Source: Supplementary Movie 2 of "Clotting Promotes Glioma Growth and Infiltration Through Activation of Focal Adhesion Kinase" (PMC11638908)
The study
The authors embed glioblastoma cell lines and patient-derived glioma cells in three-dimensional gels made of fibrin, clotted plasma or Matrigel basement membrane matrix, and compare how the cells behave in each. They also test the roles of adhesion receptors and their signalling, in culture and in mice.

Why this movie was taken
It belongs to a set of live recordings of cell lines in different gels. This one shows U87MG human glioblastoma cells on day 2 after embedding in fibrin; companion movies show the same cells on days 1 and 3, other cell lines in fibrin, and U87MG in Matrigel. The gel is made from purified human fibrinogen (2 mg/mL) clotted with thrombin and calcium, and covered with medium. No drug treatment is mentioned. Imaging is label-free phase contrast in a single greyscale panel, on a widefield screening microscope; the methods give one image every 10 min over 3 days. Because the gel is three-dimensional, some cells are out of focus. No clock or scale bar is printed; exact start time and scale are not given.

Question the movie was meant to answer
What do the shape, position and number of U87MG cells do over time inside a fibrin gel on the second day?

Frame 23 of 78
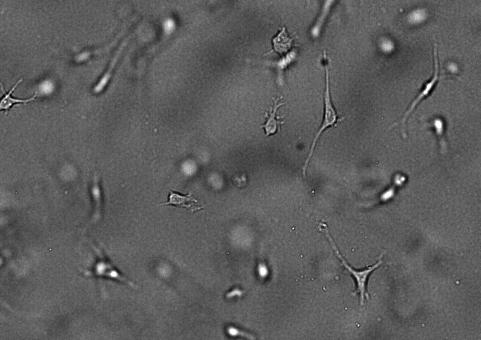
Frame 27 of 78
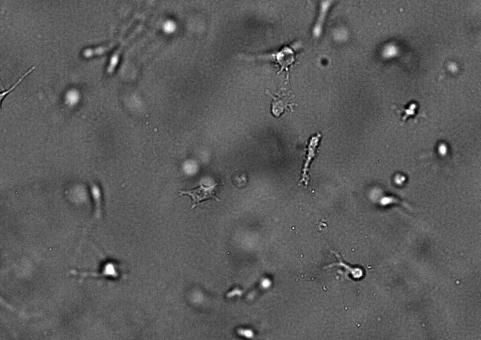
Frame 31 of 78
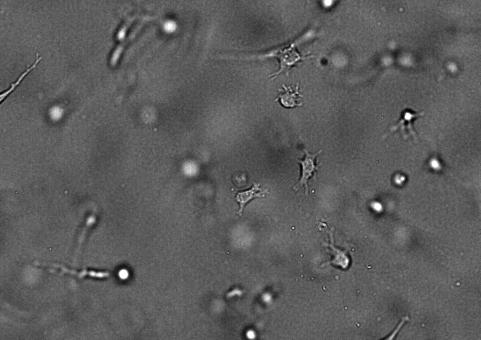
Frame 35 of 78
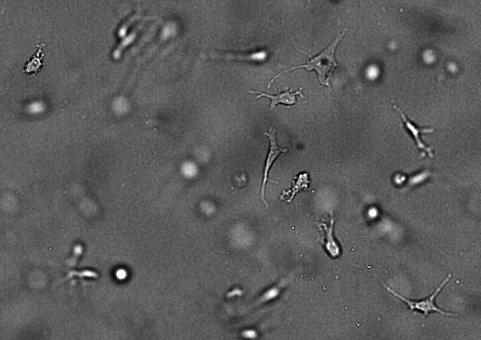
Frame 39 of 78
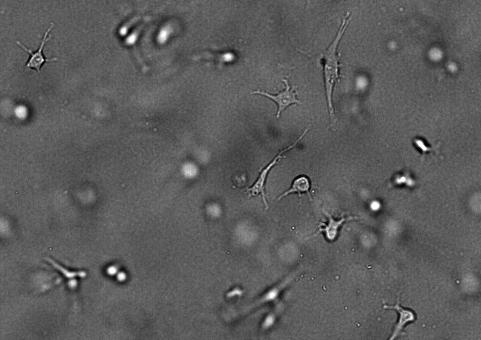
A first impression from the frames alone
Several different cells place process tips on the same inert body. Seen: the Y-shaped cell ends its long arm on this body (frames 23-25), lets go (27-29), regains it (31-36) and lies against it (38-42). After it leaves, a different, blurred three-armed cell ends an arm at the same spot (62-66). A lower-right daughter then extends to it (71-73), and a process from the pair right of centre also arrives (73-75). The body does not visibly move. The notes treat these as separate incidents and use the body only as a traction marker. Repeated arrival of unrelated cells in a sparse field suggests a preferred endpoint. Inference: it could be a stiff fibrin knot, adhesive debris, the meeting point of fibrin bundles, or a source of a short-range cue. Chance overlap in projection remains possible, because these cells passed nearby anyway.

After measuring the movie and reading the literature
Tumour cell arms repeatedly meet inert specks
Arms of several glioblastoma cells really do reach the same motionless speck in a clot gel, and similar stops occur in two other movies, but my tests do not show that specks are reached more often than chance would give.

U87MG glioblastoma cells in fibrin keep pushing out long arms and pulling them back. The first reader saw arms of several cells end on one small ring-like body and suggested a preferred endpoint.

What could not be shown comes first. Fibrin, depth and adhesion are invisible in these movies, so no cause is tested. The comparison the claim needs, tips at the ring against equally cell-rich points, was inconclusive: typically 16 tip frames against 8.7, equalled by about one point in ten, but anywhere from 2.6% to 73% with detector settings. A rescaled run ranked the ring at the 95th percentile. One body and a noisy detector give little power either way.

What is seen: four arms from at most three lineages reach the ring. The Y-cell's arm grows straight to it, holds for frames 22-25 and withdraws. A second cell's arm ends there at 62-66, but it is wider and softer than the others, so probably at another depth. The last two, at 72-74, run on through it without a visible stall. Between these, the Y-cell mostly slides past and lies against the ring. Thus two of four arrivals stop, one of them in focus.

Other movies changed my view. In the sparse U343MG movie, one cell's arm reaches a two-lobed body, is gone by frame 47, regrows along the same line by 53 and ends there until about 80; a second cell's arm ends at other specks from about 59. In movie 3 a bead cluster has arms to and past it. I noticed none in movies 1, 4 and 6, sampled coarsely. These cases were chosen by eye, with no matched control in movie 5.

Chance meetings remain the leading reading, at about 50%: pass-through is as common as stopping at the ring, movie-3 specks of moderate contrast sit at the middle of the matched distribution (band chosen afterwards), and pauses are frequent elsewhere (unmatched). Against chance stand the movie-5 return and the slightly raised average over static bodies in three movies (inflated by false tips). A holding point that catches passing tips is the main rival (25%), followed by a corridor in the fibrin that passes the body (20%). Tracks reused by other cells are known for corneal fibroblasts in fibrin (PMC7552779); that paper has no inert particle. Attraction from a distance has no support.

The source paper describes outgrowth and retraction and counts arms; the text passages and figures opened do not address endpoints. Labelled fibrin with z-stacks, and dwell measured at all bodies, would settle it.

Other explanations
1. Holding point: tips that meet an adhesive or stiff body, or fibrin fixed to it, pause there; about 25%. FOR: stops at 22-25 and 62-66; movie 5, 2 cells, one returning to the same body. AGAINST: 2 of 4 main-movie arrivals show no stop; the movie-3 cluster and, at the end, one movie-5 body are passed; no tug resolved.
2. Shared corridor (aligned fibrin or a track left by an earlier arm) passing the body; about 20%. FOR: three main-movie arms lie near one line (about 62, 42-58, 48-53 degrees); the movie-5 arm regrows along its old line. AGAINST: shared start and end points force much of this; angles differ by 5-20 degrees; fibrin unseen.
3. Attraction from a distance; about 3%. FOR: straight approaches. AGAINST: no reliable enrichment, no turning seen.
4. Projection only as the account of all arrivals; about 2%. It is likely for the blurred arm alone. Depth in movie 5 is unknown; the arms there come from bright out-of-focus cell bodies.

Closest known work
Nearest opened: PMC7552779 (passages). Corneal fibroblasts in 3D fibrin compact fibrin and lay fibronectin tracks that stay and serve as paths for other cells. Same: fibrin, several cells using one line. Differs: fibroblasts, labelled matrix, no inert particle. Left as new: glioblastoma arms stopping at, and one regrowing to, an inert body.
PMC8956187 (opened, passages): HT-1080 cells align collagen and so guide themselves. Differs: collagen, no endpoint.
PMC2711623 (abstract opening only): cells on strain-stiffening fibrin sense distant neighbours. Differs: no particle.
PMC5662575 (abstract opening only): individual protrusions guided by local fibres. Differs: no particle.
Seven searches found no paper on glioma arms repeatedly using an inert particle in fibrin.

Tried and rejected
Ridge/skeleton tip maps: rank unstable, 94-122 tips per frame, many on halos; visible arrivals only partly detected (for example several of frames 62-66 and 72-74 are missed in some settings), so a negative result is weak. Mean percentile of all static bodies (0.67-0.75) rejected as proof of attraction because bright bodies make false tips; it still counts against pure chance. Pasted-ring control: counts rose only from 8.95 to 9.22, so the ring does not make its own tips. Movie-5 line profile: signal between cell and body rises, falls to 0.1 or less at 40-49 and rises again from 52, but the signal beyond the body at 82-85 (up to 0.11) is no higher than isolated noise frames, so the late pass-through rests on the eye. Same-line overlap as proof of a track: partly circular. Movie-3 cluster as a clean replicate: rejected, it changes from two to four beads around 84-88. My first verdict ('not real') was withdrawn after viewing movie 5.

